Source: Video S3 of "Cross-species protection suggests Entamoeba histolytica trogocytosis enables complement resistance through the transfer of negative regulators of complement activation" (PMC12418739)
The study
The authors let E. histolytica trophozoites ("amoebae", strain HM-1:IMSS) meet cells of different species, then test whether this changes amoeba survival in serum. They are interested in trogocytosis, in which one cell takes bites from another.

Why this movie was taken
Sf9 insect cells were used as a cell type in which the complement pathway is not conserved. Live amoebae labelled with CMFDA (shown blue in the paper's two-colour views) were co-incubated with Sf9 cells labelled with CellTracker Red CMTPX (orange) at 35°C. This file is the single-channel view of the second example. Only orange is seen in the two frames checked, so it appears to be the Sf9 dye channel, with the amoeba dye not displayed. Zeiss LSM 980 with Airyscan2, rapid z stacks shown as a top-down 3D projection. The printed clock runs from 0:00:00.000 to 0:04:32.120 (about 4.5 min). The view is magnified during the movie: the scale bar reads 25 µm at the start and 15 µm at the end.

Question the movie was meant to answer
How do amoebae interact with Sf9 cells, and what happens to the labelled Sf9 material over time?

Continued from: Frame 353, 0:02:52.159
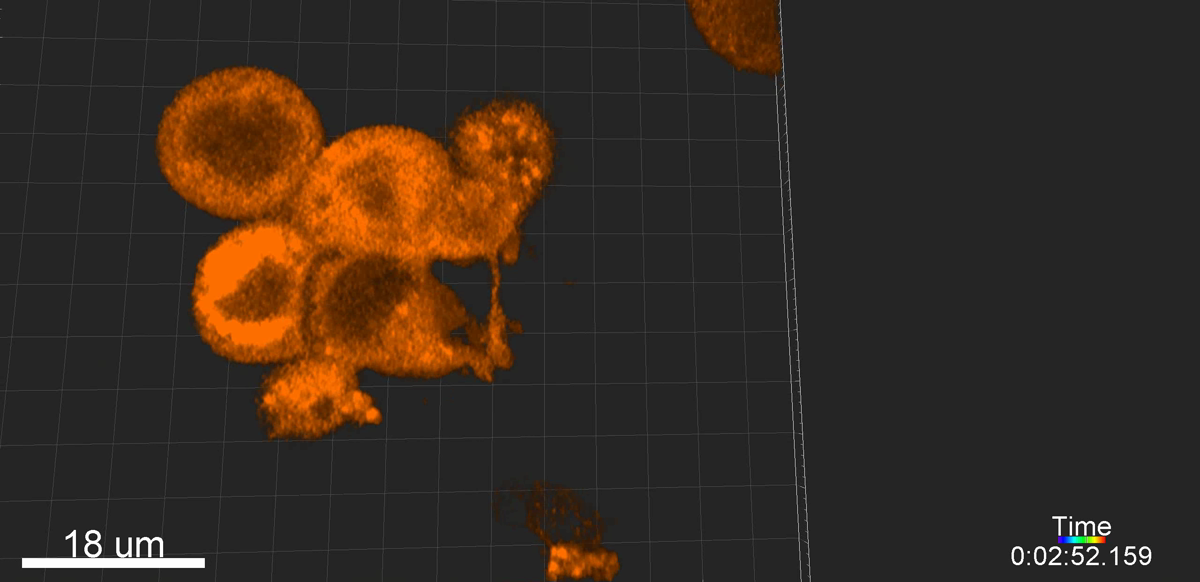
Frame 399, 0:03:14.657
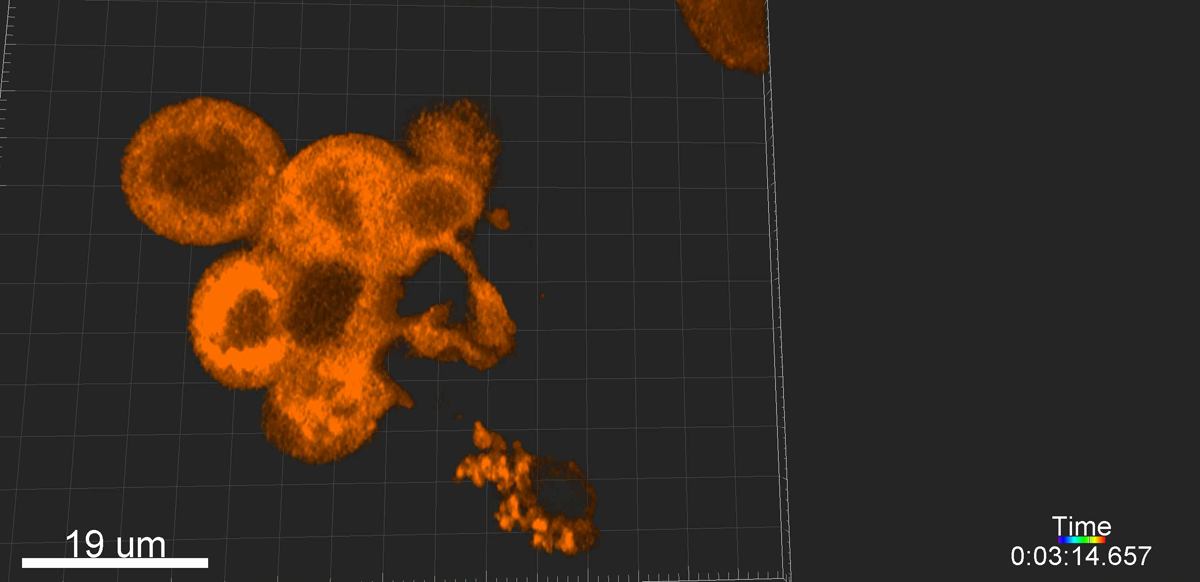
Both Sf9 donors are still being drawn into one amoeba, and cytoplasm may be flowing into the tether it holds. The strand thickens steadily from about 1 µm to 2 µm, and by 3:14 its far end is a club about 4 µm wide. Over the same period the first donor's broad wedge is reduced to an arm about 3 µm wide that meets or overlaps the club, and the gap they enclose opens to 7–8 µm. In the matched view CMFDA-labelled cytoplasm fills this gap and surrounds both the club and the arm, so the two processes lie within one feeding site. Stretching explains the reshaping, but depth is also shifting: the second donor's small dark centre, lost from view earlier, re-emerges at the strand's root from about 2:56.

A labelled knob near this root stands clear as a fragment about 2 µm across by 3:14. It sits at the outer edge of the amoeba, not inside it, so an ingested bite is unlikely. The granular body beside the first donor fills to about 11 µm and extends a spike, making it look more like an Sf9 cell. Away from the cluster, beaded clumps border a hollow ring about 6 µm wide that carries no amoeba signal, so a dead cell's remains are the better reading.

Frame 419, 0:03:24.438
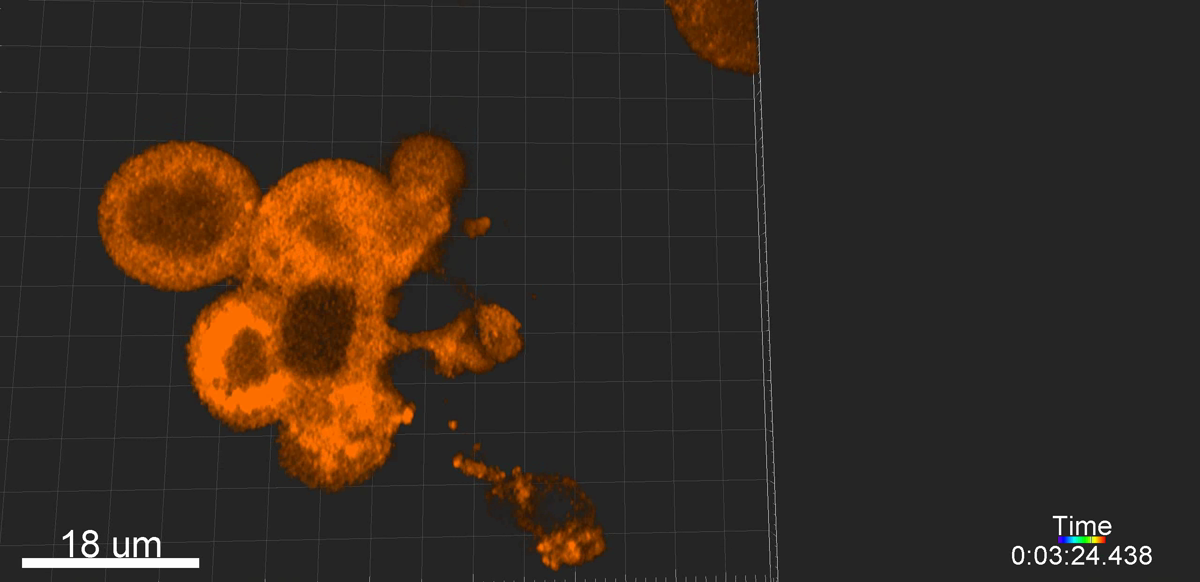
The second Sf9 donor's tether fades while the club at its end stays inside the amoeba, beside the first donor's arm. The strand thins steadily from about 2 µm to a thread by 3:21, and only faint dots remain by 3:24, while the club rounds to about 5–6 µm and does not recoil with the root. The root cell's dark centre blurs over the same seconds, so the tether may again have left the imaged depth, as it did before 2:52; in the matched view its faint line can still be traced across the amoeba. A cut is not established.

The club keeps its continuity, or overlap, with the first donor's arm, whose base narrows from about 3 to under 2 µm, a squeeze like that on the earlier bulb. CMFDA-labelled cytoplasm surrounds club and arm except toward the donor. Continued traction is likely, but no bite detaches.

The spike on the granular cell shortens to a bright bead. The distant beads thin into a file pointing toward the cluster and gather at the far end of a dim, ring-filled body about 10 µm wide. This body lacks CMFDA-labelled cytoplasm and has barely moved since the start, which fits a dead cell's remains and not a vacuolated amoeba.

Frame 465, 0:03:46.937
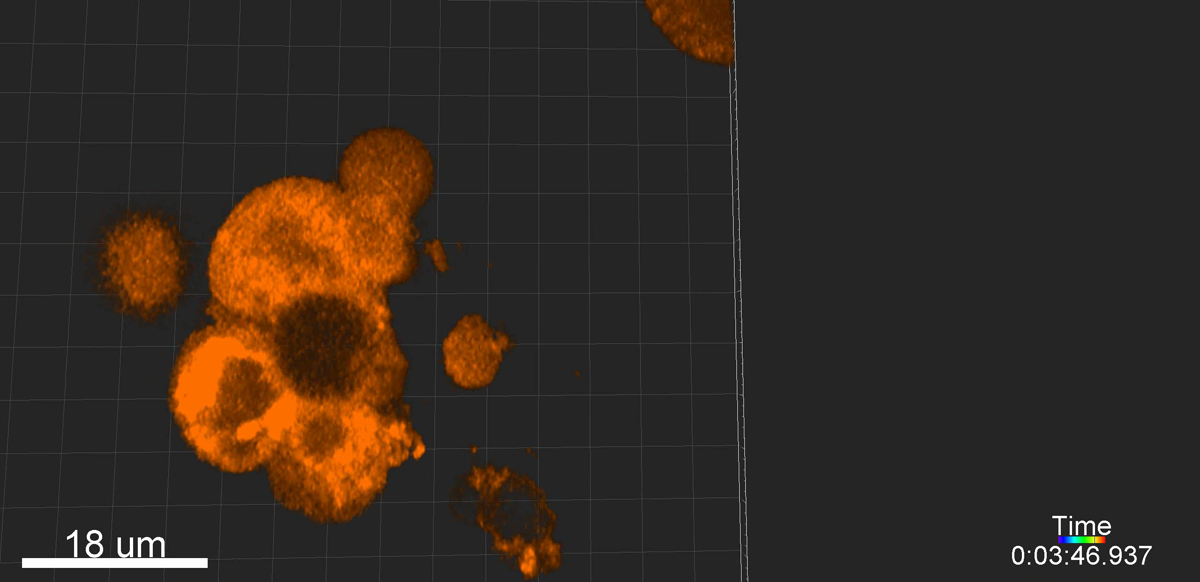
The amoeba has probably cut and enclosed a bite: the labelled club now stands free of both Sf9 donors and lies inside the amoeba's outline. The first donor's arm thins until about 3:40, is reduced to a faint link by 3:42 and is broken by about 3:44. By 3:47 the club has rounded to about 6.5 µm, and roughly 3 µm separates it from the donor. In the matched view CMFDA signal surrounds most of its edge, including much of the former neck side, and is weaker in its core, as expected of an object displacing amoeba cytoplasm. The club keeps its dye, so it probably resealed. A top-down projection cannot exclude a link above or below.

The first donor's edge bulges smoothly outward, as expected when traction is released. Its dark centre has grown from the roughly 7 µm it held until about 2:37 to nearly 10 µm.

The second tether is still visible from about 3:28 to 3:40 and is then lost, roughly as the root cell's dark centre sharpens and blurs. The outlying cell also shrinks from about 16 to 8 µm as it leaves the imaged depth, so hidden links remain possible. The distant beads lose their file.

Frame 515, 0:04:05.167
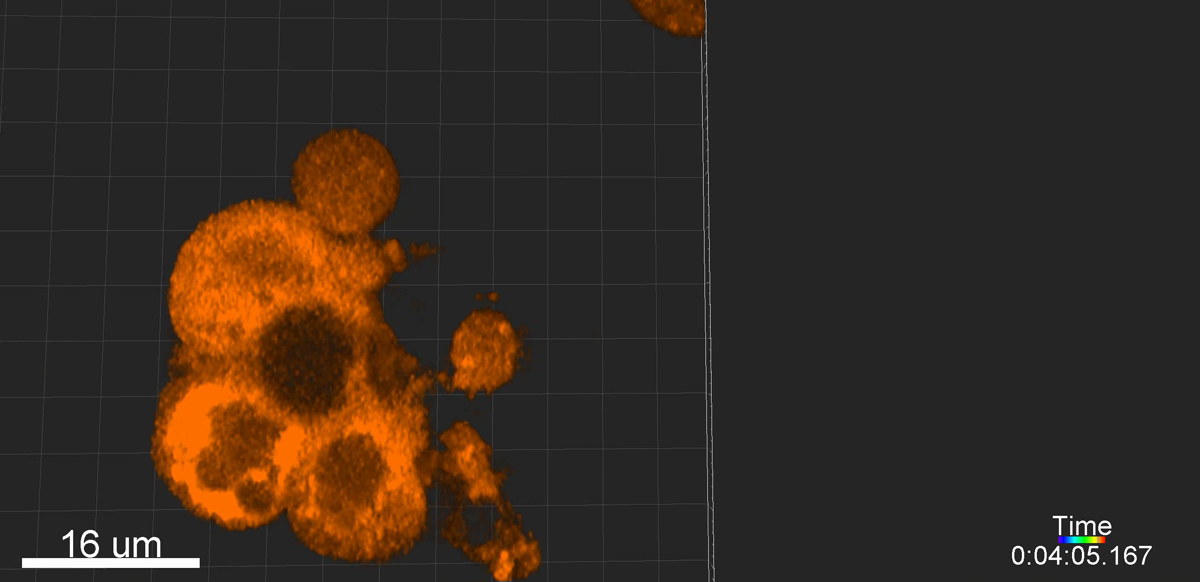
The amoeba keeps its club while touching the cluster again, and a thin labelled link between club and cluster seems to be re-forming or coming back into view. The club stays separate and 6–7 µm across until about 3:57. It then shows a small tail, and by 4:05 faint beads nearly bridge the gap to a point drawn out where the first donor meets the granular cell. In the matched view the club stays inside the amoeba's outline, while amoeba lobes spread onto this border and between the granular cell and the beads. A thin tether returning to the imaged depth, or a fresh pull, could explain the link, so complete scission is not certain.

The 2 µm fragment beside the second donor comes to rest on that donor's edge from about 3:50, where it looks like a stub; it is not the foot of the old tether, and it stays outside the amoeba.

The granular cell smooths and its dark centre widens from about 3 to 6–7 µm, probably its nucleus in an intact Sf9 cell. The cluster has now come to the debris rather than the reverse: by 3:54 the first donor had moved about 30 µm relative to the stationary border cell, the debris less than 5 µm. The outlying cell fades by about 3:59, so depth is still shifting.

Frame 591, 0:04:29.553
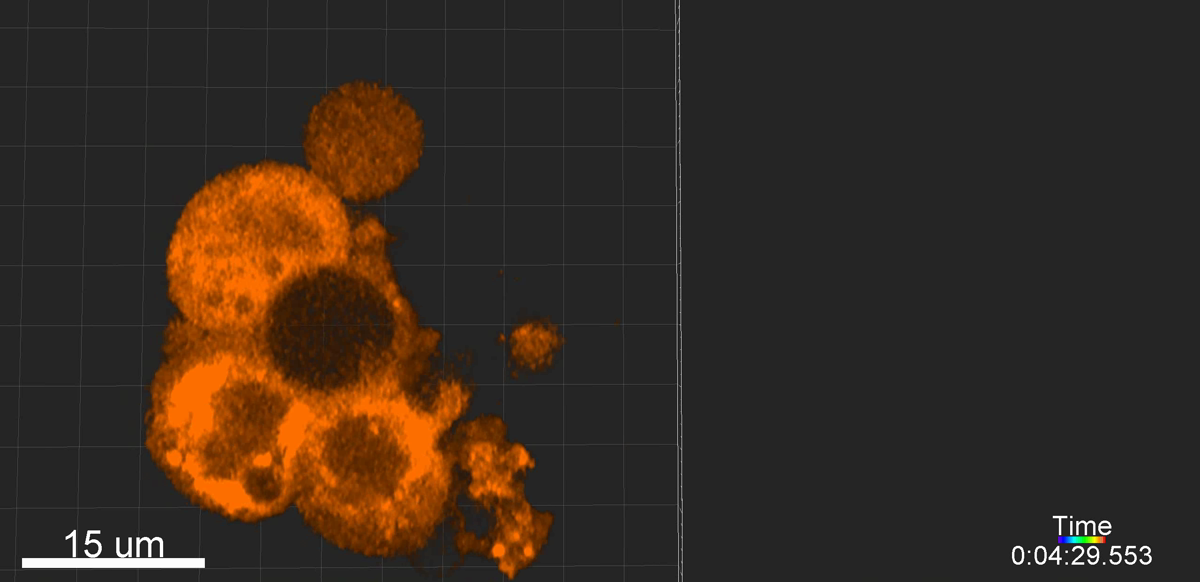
The amoeba draws back from the cluster with the club still inside its outline, and the last visible link breaks up. By about 4:09 a thin strand joins the club to the border between the first donor and the granular cell. It separates into a bead and a spike by 4:13, is a row of faint dots until about 4:18, and then fades, leaving roughly 4 µm between club and cluster. In the matched view the amoeba's upper part pulls away over the same seconds while a lower lobe keeps its hold on the granular cell, so stretching and breakage of the tether is likely.

The club narrows step by step from about 7 µm at 4:11 to under 4 µm by 4:27, dims, and then recovers slightly. This reversal fits passage through the imaged depth better than digestion.

The first donor's dark centre continues a gradual widening, from about 10 to 11 µm. It has no CMFDA signal, so it is not an amoeba; it may be a swelling nucleus in a damaged cell.

The second donor sinks from view, leaving a ragged lobe that carries the attached fragment beside the larger cell. The granular cell gains a knob about 2–3 µm wide facing the amoeba's lobe, possibly renewed pulling. The main cluster keeps its dye, which argues against widespread lysis.

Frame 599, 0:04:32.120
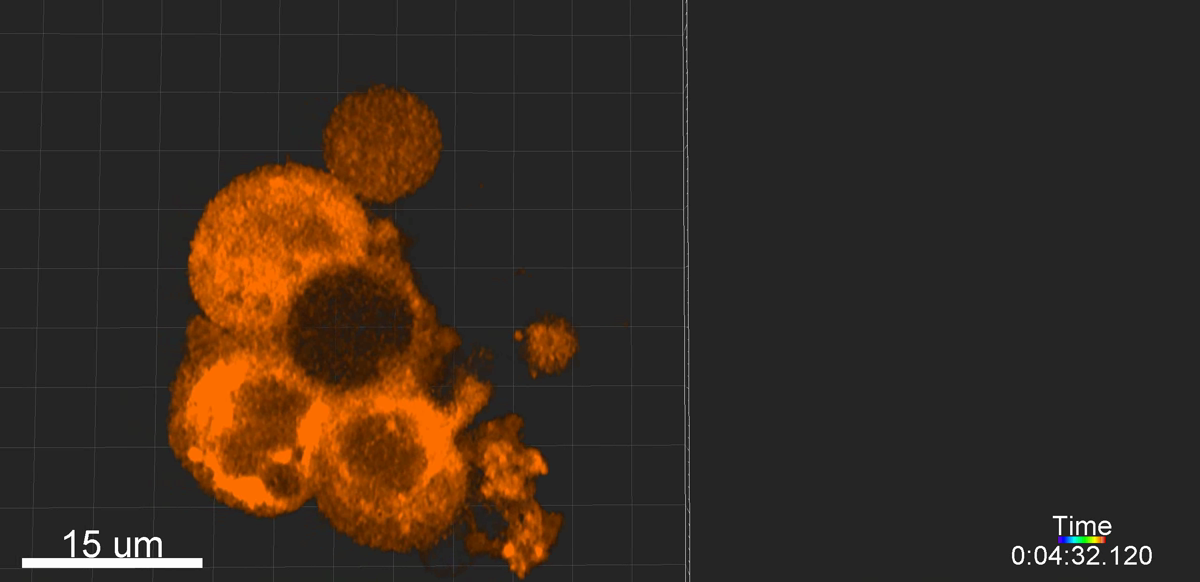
The amoeba is probably drawing out the granular Sf9 cell: its knob slims into a finger about 4 µm long and 2 µm wide, still broadly rooted in the cell. In the matched view the finger lies between two amoeba extensions, the arrangement seen at the first process at the start. The change comes at one step near 4:30.8 and then holds, so it is one new z stack and gives no speed. A tilt of the knob could also contribute, although neighbouring nuclei barely change.

The club, about 4 µm across with a small bead on its donor-facing side, brightens slightly and stays inside the amoeba's outline, well clear of the cluster. It is the best candidate for a completed bite. The first donor's round centre, still about 11 µm, is darker than its neighbours' probable nuclei. It carries no CMFDA signal, so a swollen nucleus or a vacuole is likelier than a pressed-in amoeba.

The movie ends with Sf9 cells repeatedly deformed and largely retaining dye. Read with its matched view, this is consistent with trogocytosis, with labelled Sf9 material carried inside the outline of one amoeba.

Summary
In work with human cells, *E. histolytica* attaches through its Gal/GalNAc lectin and uses actin to ingest bites of living cells (PMC6495370). This file displays only CMTPX-labelled Sf9 cells, but the matched two-channel view (Video S2) places one CMFDA-labelled amoeba against the cluster throughout. At 0:00 it already cups a process drawn from one Sf9 cell. By 1:11–1:24 this process is a bulb on a thinning neck, and by 1:38 the neck has widened again. A second process forms a knob beside it by 1:54, with an amoeba lobe filling the gap between the donors. The first bulb fades by 2:08, while the second process becomes a long tether by 2:52. A club lies beside the first donor at 3:24, separates by 3:44–3:47 inside the amoeba's outline, regains a thin link near 4:09, and is clear of the cluster from about 4:18. By 3:54 the first donor has moved about 30 µm relative to a stationary Sf9 cell. Cells also shift in depth, so some losses and reappearances are optical. Most clustered cells keep their dye.

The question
The movie, read with its matched view, largely answers this. Labelled Sf9 cytoplasm is drawn into processes, necks and knobs over tens of seconds (0:00, 1:11, 1:54, 3:14), each held in cups or margins of the same amoeba. Most necks that looked cut (1:24, 1:56, 3:24) were followed by a visible link. The club is the strongest bite: at 3:47 it is 6.5 µm wide and largely rimmed by amoeba cytoplasm, and at 4:32 it is still inside the amoeba's outline, about 4 µm across. Its thin link near 4:09 means complete scission is probable, not proven, and a top-down projection cannot exclude overlap. Digestion is not shown: the club's shrinkage partly reverses. Complement resistance is not tested here.

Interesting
1. The first bulb's neck nearly closes at 1:24, then widens by 1:38. Amoebae may abandon or repeat bites, with scission as the limiting step. In CHO cells, trogocytosis also passes through narrow tunnels before a closed vesicle forms (PMC5524646). Confidence is low to moderate, because tilt could mimic reopening. Fast volumetric imaging of amoeba actin and Sf9 membrane would test this.

2. The first donor's dark centre stays near 7 µm until 2:37, then widens steadily to about 11 µm by 4:20 and darkens. It holds no CMFDA signal, so it is not an amoeba; a nucleus swelling in a damaged cell is a plausible guess. Confidence is high for the apparent widening but low for its cause, because depth could contribute. A DNA dye and a calcium or viability dye would test this.

3. The cluster and amoeba travel together to the beaded, ring-filled debris, which stays nearly still (0:00, 3:54). A feeding amoeba may tow its prey, or flow may carry a loosely attached cluster. Confidence is high that the cluster moves and low on the cause. Tracking fed-on and untouched clusters in the same dish would separate these.

